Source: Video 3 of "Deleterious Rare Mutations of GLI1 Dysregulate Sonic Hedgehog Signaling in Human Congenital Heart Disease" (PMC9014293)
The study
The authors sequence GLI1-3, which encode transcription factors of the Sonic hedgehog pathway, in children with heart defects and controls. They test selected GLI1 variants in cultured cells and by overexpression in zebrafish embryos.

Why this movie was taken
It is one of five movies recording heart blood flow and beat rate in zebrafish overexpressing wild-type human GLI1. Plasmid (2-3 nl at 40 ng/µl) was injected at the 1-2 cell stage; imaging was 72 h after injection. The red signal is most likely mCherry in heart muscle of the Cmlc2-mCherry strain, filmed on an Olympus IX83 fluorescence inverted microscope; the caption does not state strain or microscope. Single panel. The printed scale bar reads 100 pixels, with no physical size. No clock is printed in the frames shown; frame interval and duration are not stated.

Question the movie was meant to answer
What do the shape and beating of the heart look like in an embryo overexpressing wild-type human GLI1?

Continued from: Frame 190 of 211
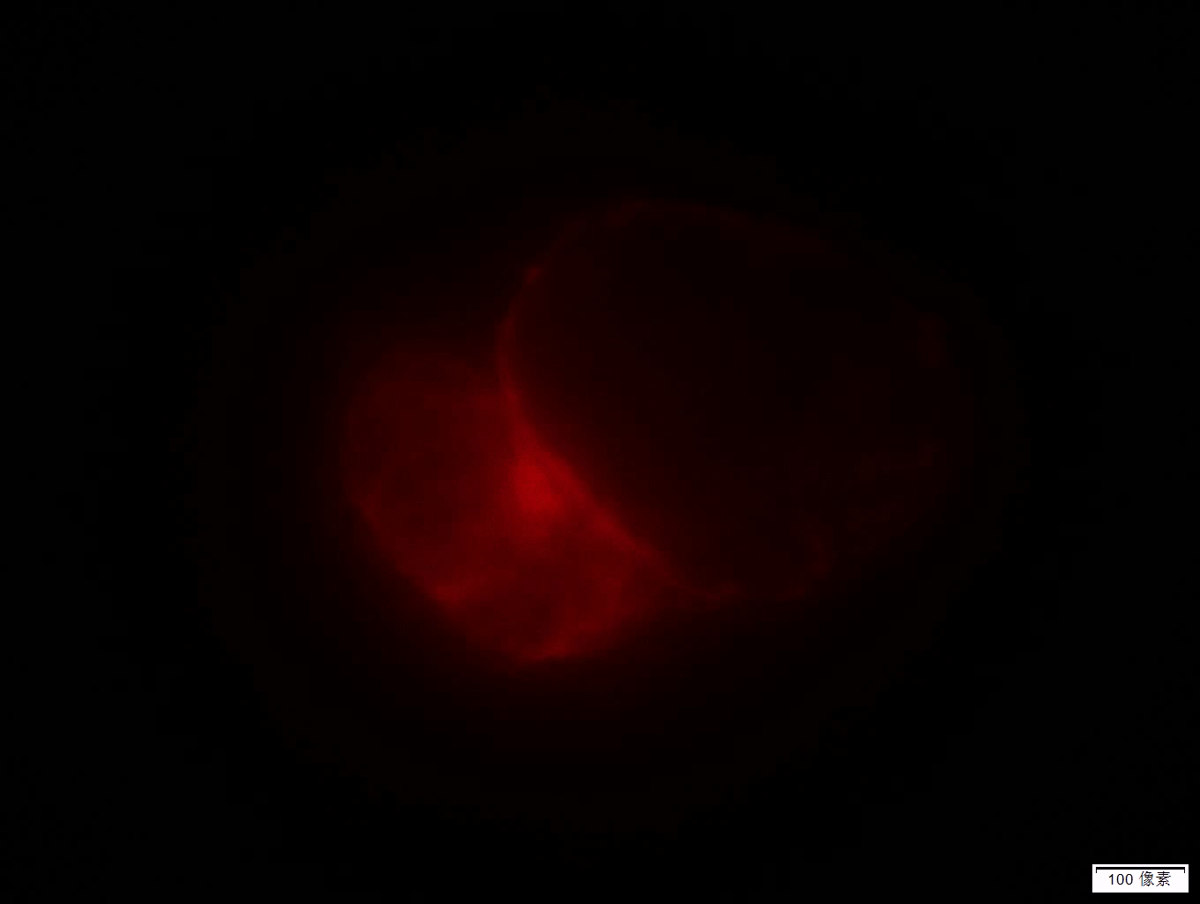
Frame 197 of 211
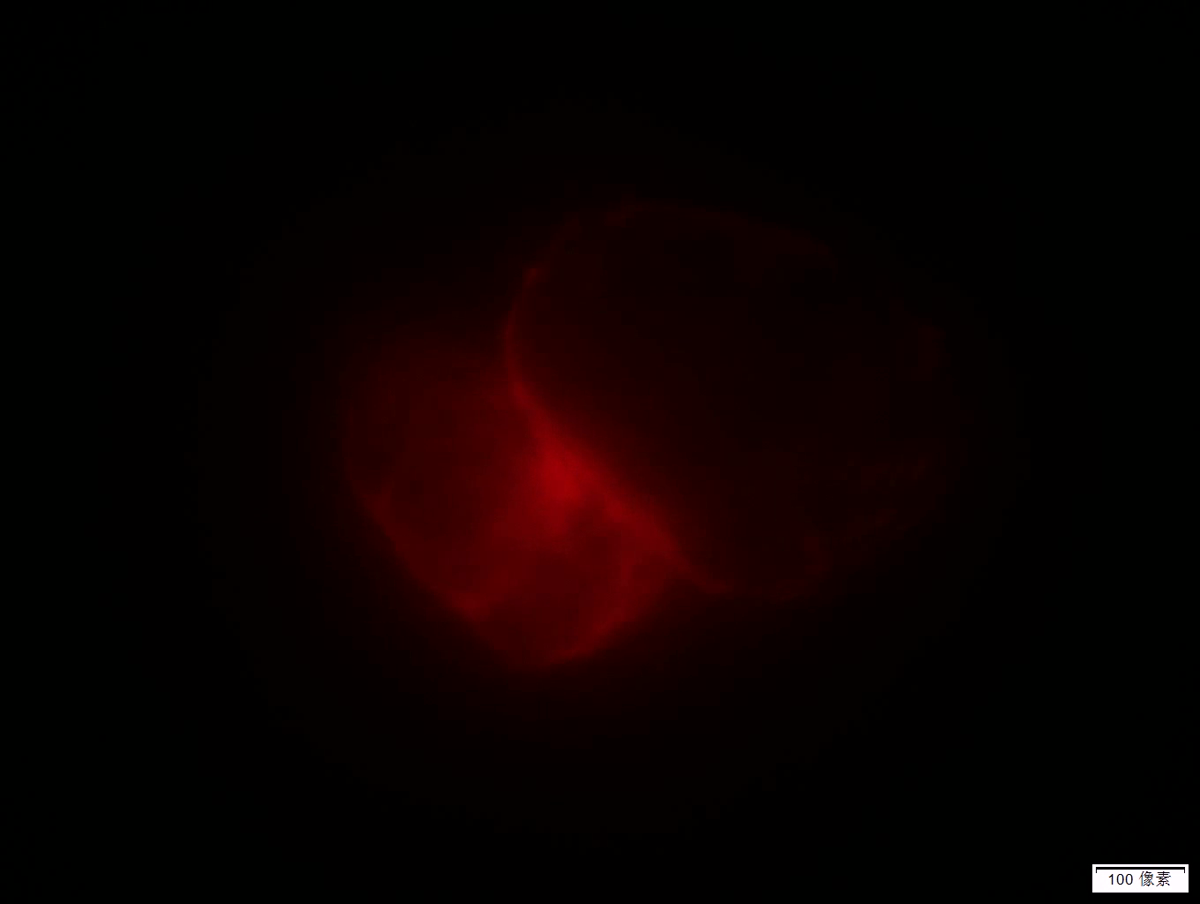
The atrium ends the rest with another contraction and fills the ventricle. At 194 the atrial outline falls by about 14 to 17 percent, its top, bottom and ventricular side all draw in, and its signal rises by about a quarter to a third. The ventricle has then only begun to broaden.

By 195-196 the ventricle is round, with a darker lumen and a smooth wall, and the junction is pushed furthest toward the atrium. The atrium meanwhile relaxes and its wall returns in steps, so it is at its smallest about two frames before the ventricle is at its fullest. That order is atrial systole driving ventricular filling. By 197 the junction has begun to turn back, the first sign of ventricular shortening.

The atrium began its last beat at 169, making this cycle about 25 frames after one of 19. Beat spacing is variable, with every atrial contraction still followed by ventricular filling and no proven dropped beat.

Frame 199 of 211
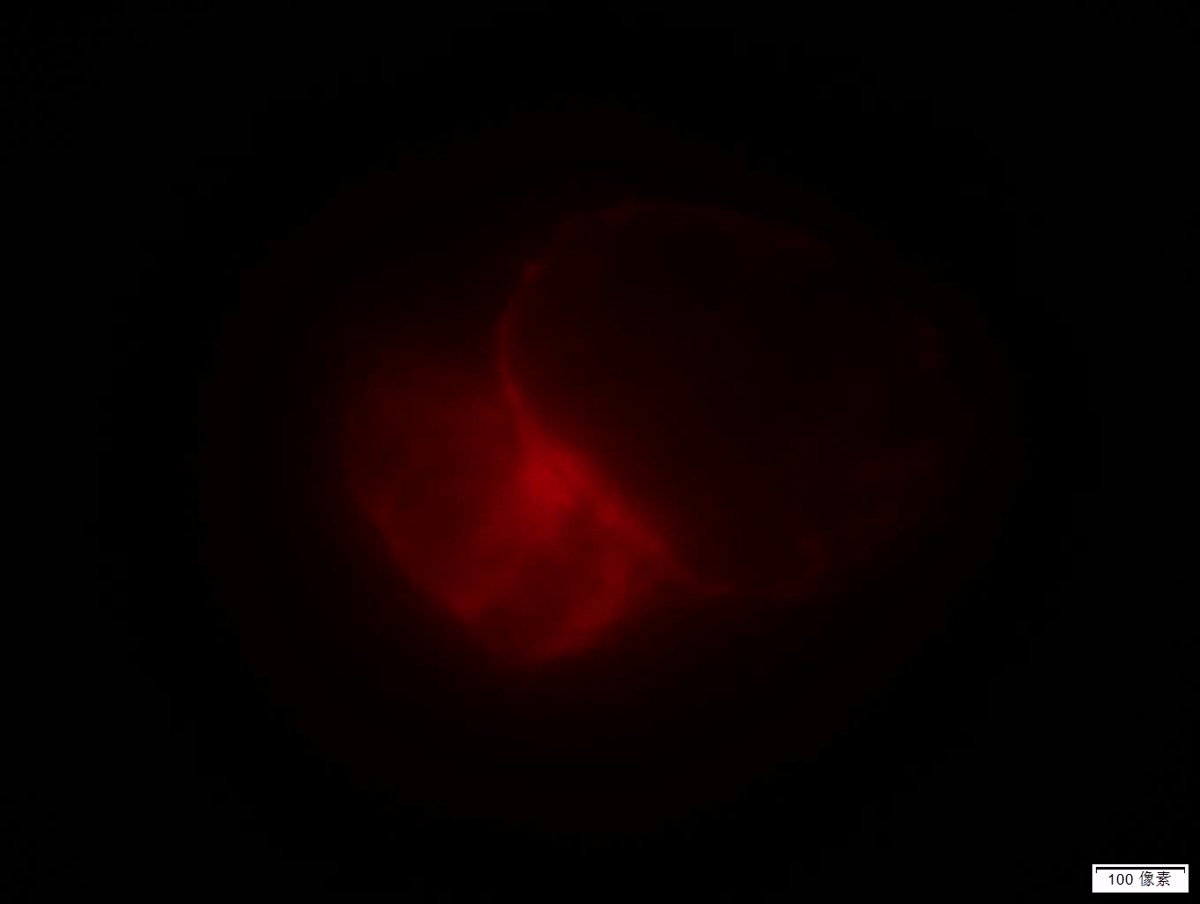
The ventricle has turned from filling to ejection, and its wall draws in over these two frames. The dark lumen narrows, the muscle beside the atrium moves inward and looks thicker, and streaks begin to reappear. Cardiomyocyte shortening probably raises pressure to push blood toward the outflow tract, though flow itself is not visible. Ejection is incomplete, because the lumen remains broader than in the resting state.

Both ventricular lobes brighten together, and the edge of the paler one draws in as well. Two parts of one contracting chamber should do this.

The atrium behaves oppositely. Its wall advances toward the ventricle as the junction retreats, so it is expanding while its neighbour shrinks. Venous inflow into relaxed muscle would explain that, helped by the ventricle drawing the junction away; leakage back across the canal would look similar without labelled blood.

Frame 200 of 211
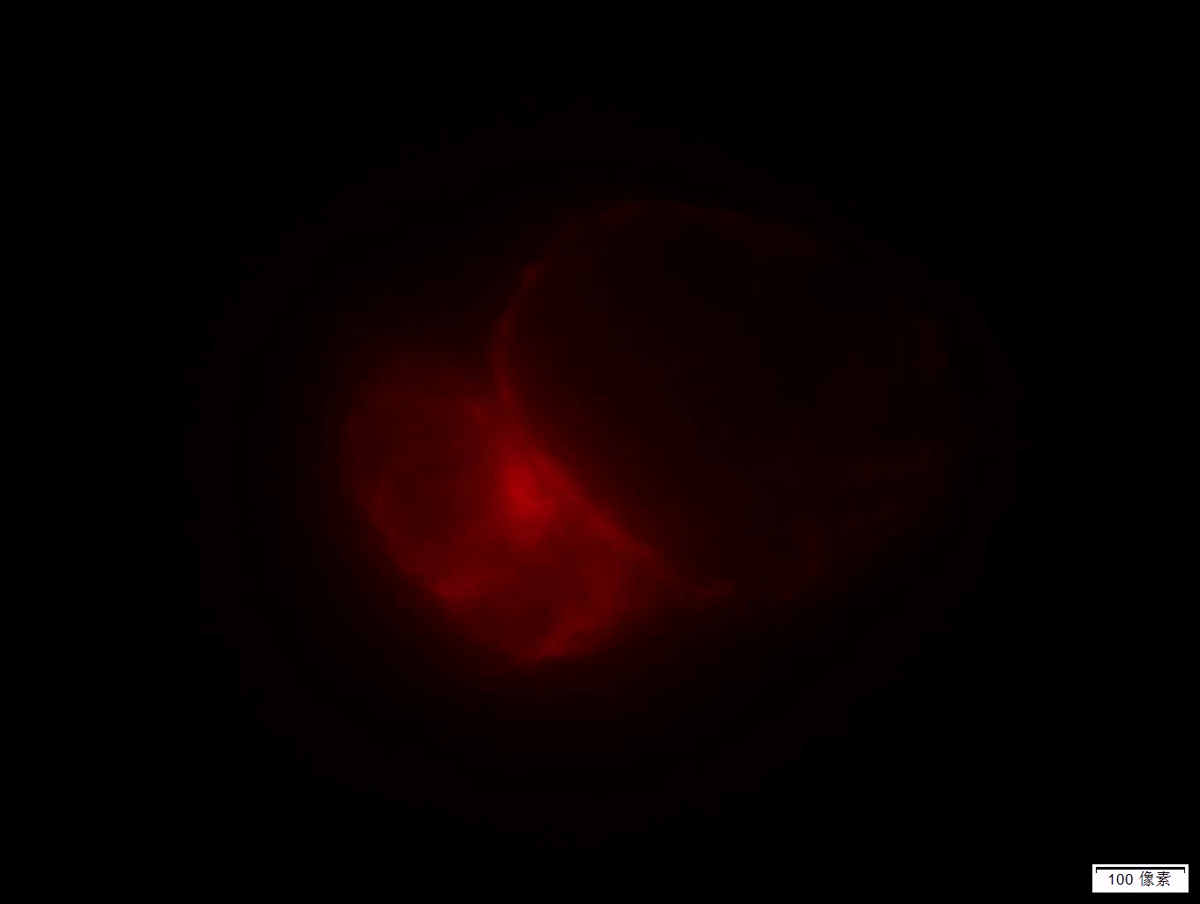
The ventricle completes the fast part of its ejection. Its lumen shrinks to a hazy remnant, the wall facing the atrium draws in, and the muscle along its tip becomes thicker and streaked, as expected when cardiomyocytes shorten together. The atrioventricular junction moves away from the atrium and becomes brighter and more compact, consistent with denser packing of muscle.

The paler lobe's rim tightens and sharpens at the same time, so the whole ventricle is contracting, not one lobe into the other. The atrium keeps its full outline, and its wall follows into the space left behind.

The image is held for frames 200-202 and probably belongs to the last of them, so this step spans about three frames. The previous ejection showed the same late acceleration, so ventricular shortening does seem fastest near its end, but its speed cannot be read from this single jump.

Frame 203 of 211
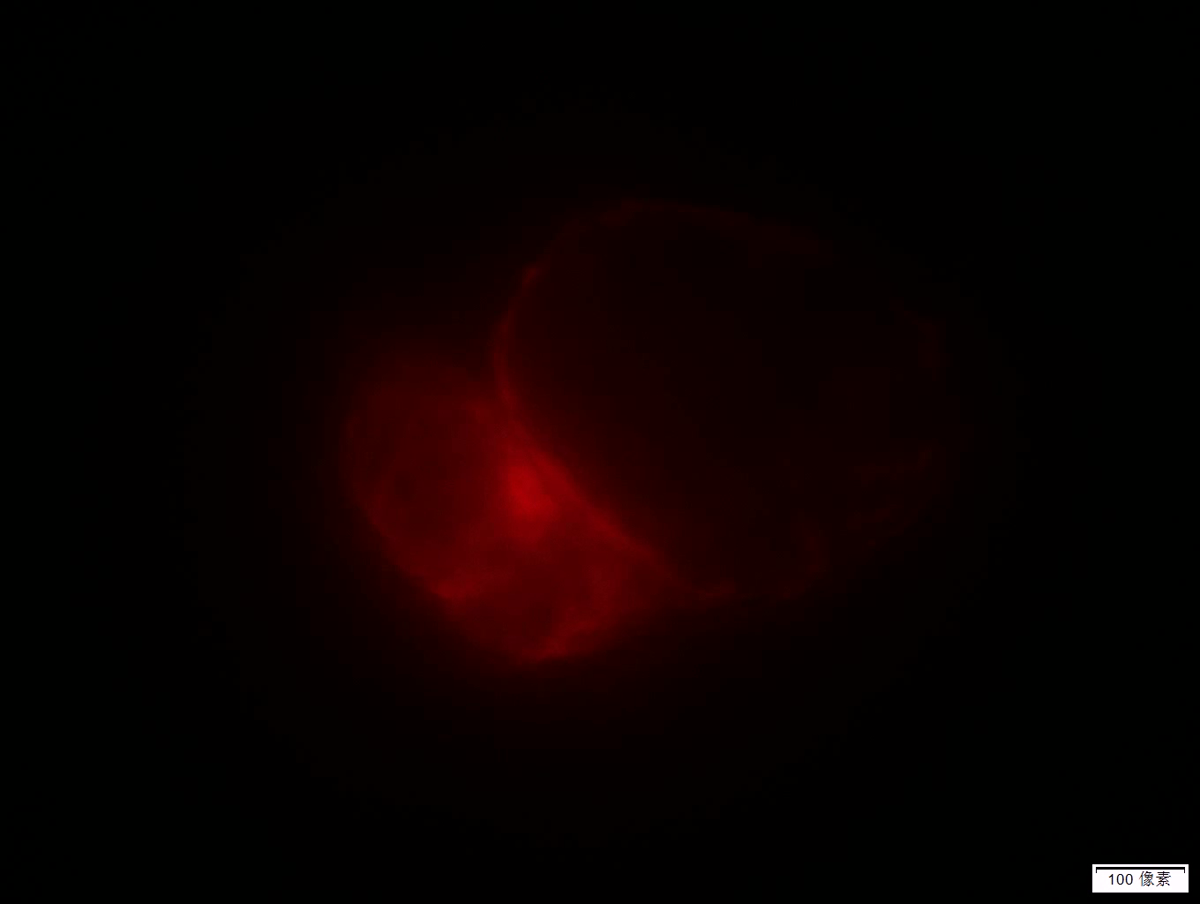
The ventricle has finished ejecting and just begins to relax. One held image covers 200 to 202; at 203 the atrioventricular junction moves very slightly back toward the atrium. The ventricle stays small, with a hazy interior and thick, streaked muscle at its tip, so the burst of cardiomyocyte shortening is over. Calcium is probably being cleared and tension falling, without any quick rounding.

The paler lobe dims slightly and its rim eases outward, the same early recoil that followed ejection at 177. The atrium remains full and hardly changes, so it has already taken in the blood for the next beat.

The last ejection ended near 177 and this one by about 202, some 25 frames apart. That matches the 25 frames between the atrial contractions at 169 and 194, so the two chambers stay coupled one to one even as the cycle length changes.

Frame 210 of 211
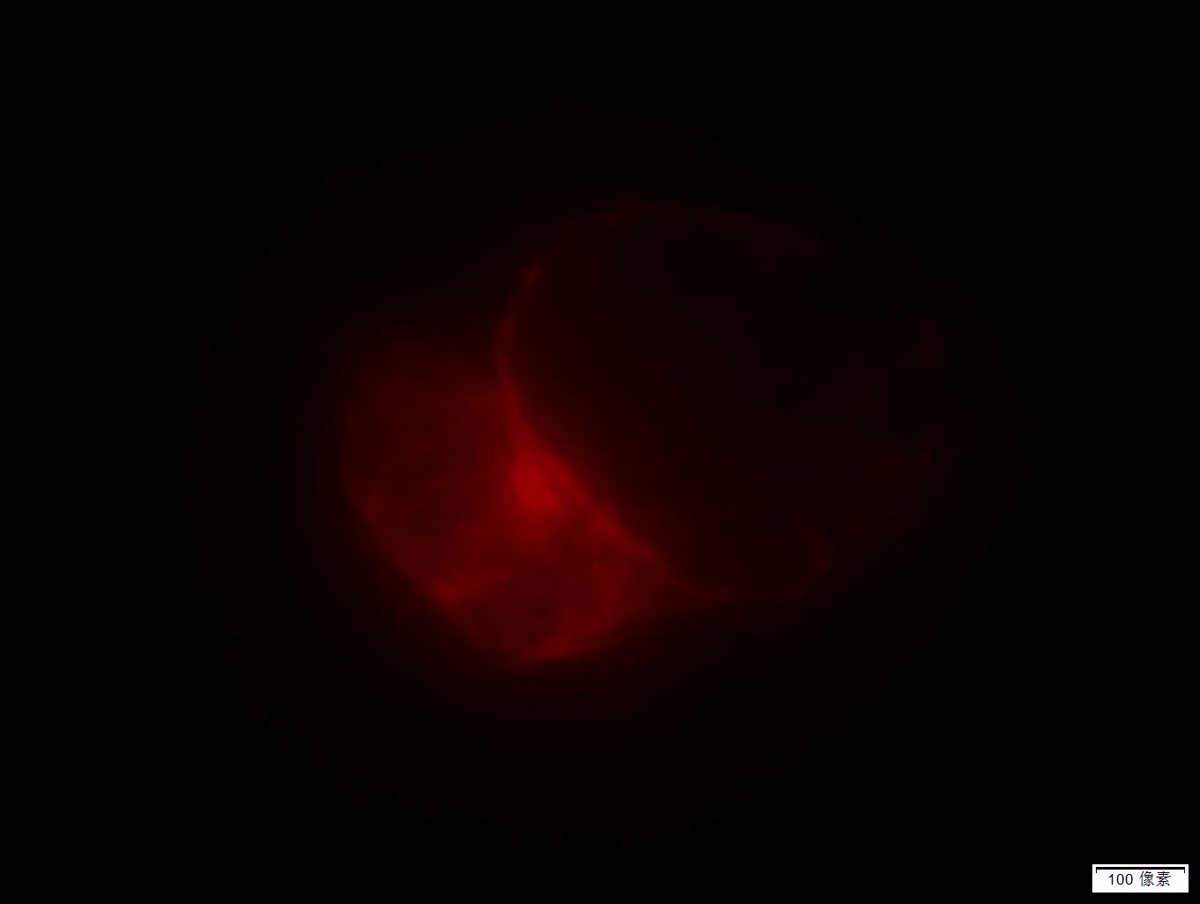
The ventricle recoils slowly and then settles into rest, with no new beat by frame 210. The atrioventricular junction eases toward the atrium, the atrial wall gives way slightly and both ventricular lobes dim a little. The ventricle nevertheless stays small and streaked, while the atrium keeps its full outline. Its cardiomyocytes have probably relaxed and await the next impulse. The atrium last contracted at 194, 16 frames ago, and cycles have run 19 to 25 frames, so no beat is missing.

A faint curved line shows inside the outer glow of the paler lobe. It could be the inner face of the ventricular wall or a fold in it, with out-of-focus light from muscle above and below forming the glow outside.

The heart ends as it has rested throughout: a ballooned, thin-walled atrium beside a smaller ventricle, both still contracting in order. This shape differs clearly from the normal embryo of the series, but one injected embryo cannot show that GLI1 caused it.

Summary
The heart works as a two-chambered pump with a greatly enlarged atrium. The large, dim, thin-rimmed body is most likely this atrium, not yolk: it carries the muscle reporter in its wall and shrinks on all visible sides at the start of every beat. The brighter domain is the ventricle, whose two lobes fill and empty together. In each cycle the atrium loses roughly 12-20 percent of its outline and its wall brightens, the ventricle rounds out over the next two or three frames, and then ejects by about seven to eight frames after atrial onset while the atrium refills. The ventricle recoils slightly and rests nearly empty, so atrial contraction supplies most of its filling. Atrial contractions begin near frames 20-21, 43, 64, 86-87, 108, 127, 150, 169 and 194; frame 1 catches the end of an earlier one. Cycles last 19-25 frames, about 22 on average, with every atrial beat followed by a ventricular one. A one-frame shift of the whole heart at 143 is probably a small twitch. Reporter brightness and resting shape do not change over the movie. The file holds one image for three frames in every ten (20-22, 150-152, 200-202), so several sudden steps are slower than they look.

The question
The movie answers the question in large part. The shape is abnormal compared with the normal embryo of the series (Video S1): at rest the atrium covers about twice the area of the ventricle, by rough outlines, whereas in S1 the chambers are of similar size. The supplement also lists S3 among the abnormal hearts. The beating is ordered, atrium before ventricle, but has long pauses and mildly variable spacing. The S1 heart cycles in about 5-6 frames and hardly rests. If both were recorded at the same frame interval, which is not stated, this heart beats about four times more slowly; taking S1 to beat near the published 171 per minute at 72 hours (PMC13262856), that would be some 43 per minute. This is a guess, not a measurement. Blood flow is not visible. The chambers lie side by side along a broad border, but one projection cannot measure looping, and pericardial swelling cannot be judged. One injected embryo without matched replicates does not prove that GLI1 caused the defect.

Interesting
The ballooned atrium still contracts. It might be stretched by backflow through a leaky canal, by a stiff or weak ventricle that accepts little blood, or by slow beating that leaves long filling times. The ventricle's small diastolic recoil favours poor passive filling, with low confidence. The atrium's expansion during ejection fits venous filling or backflow equally. Labelled blood cells filmed at high speed across the canal would separate these.

Early cycles are nearly even (about 22, 21, 22-23 and 21-22 frames), then they alternate short and long (19, 23, 19, 25). The rests vary more than the contractions, which points to pacemaker timing rather than muscle. Zebrafish lacking Hedgehog signalling have more pacemaker-region muscle, slower hearts and occasional arrhythmia (PMC12863301), so disturbing the pathway could plausibly affect pacing, although overexpression is the opposite manipulation and nobody can infer its effect from this movie. With so few beats confidence is low; long timestamped calcium recordings in injected and control siblings, with a count of Isl1-positive inflow cells, would test it.

The defect differs among injected embryos: Video S2 also shows a very large, thin-rimmed, contracting chamber beside a small bright one, while S5 shows a stretched heart with chambers end to end. Mosaic plasmid inheritance or differing severity could explain this. Mapping which cells carry the plasmid against chamber size in many embryos would decide.

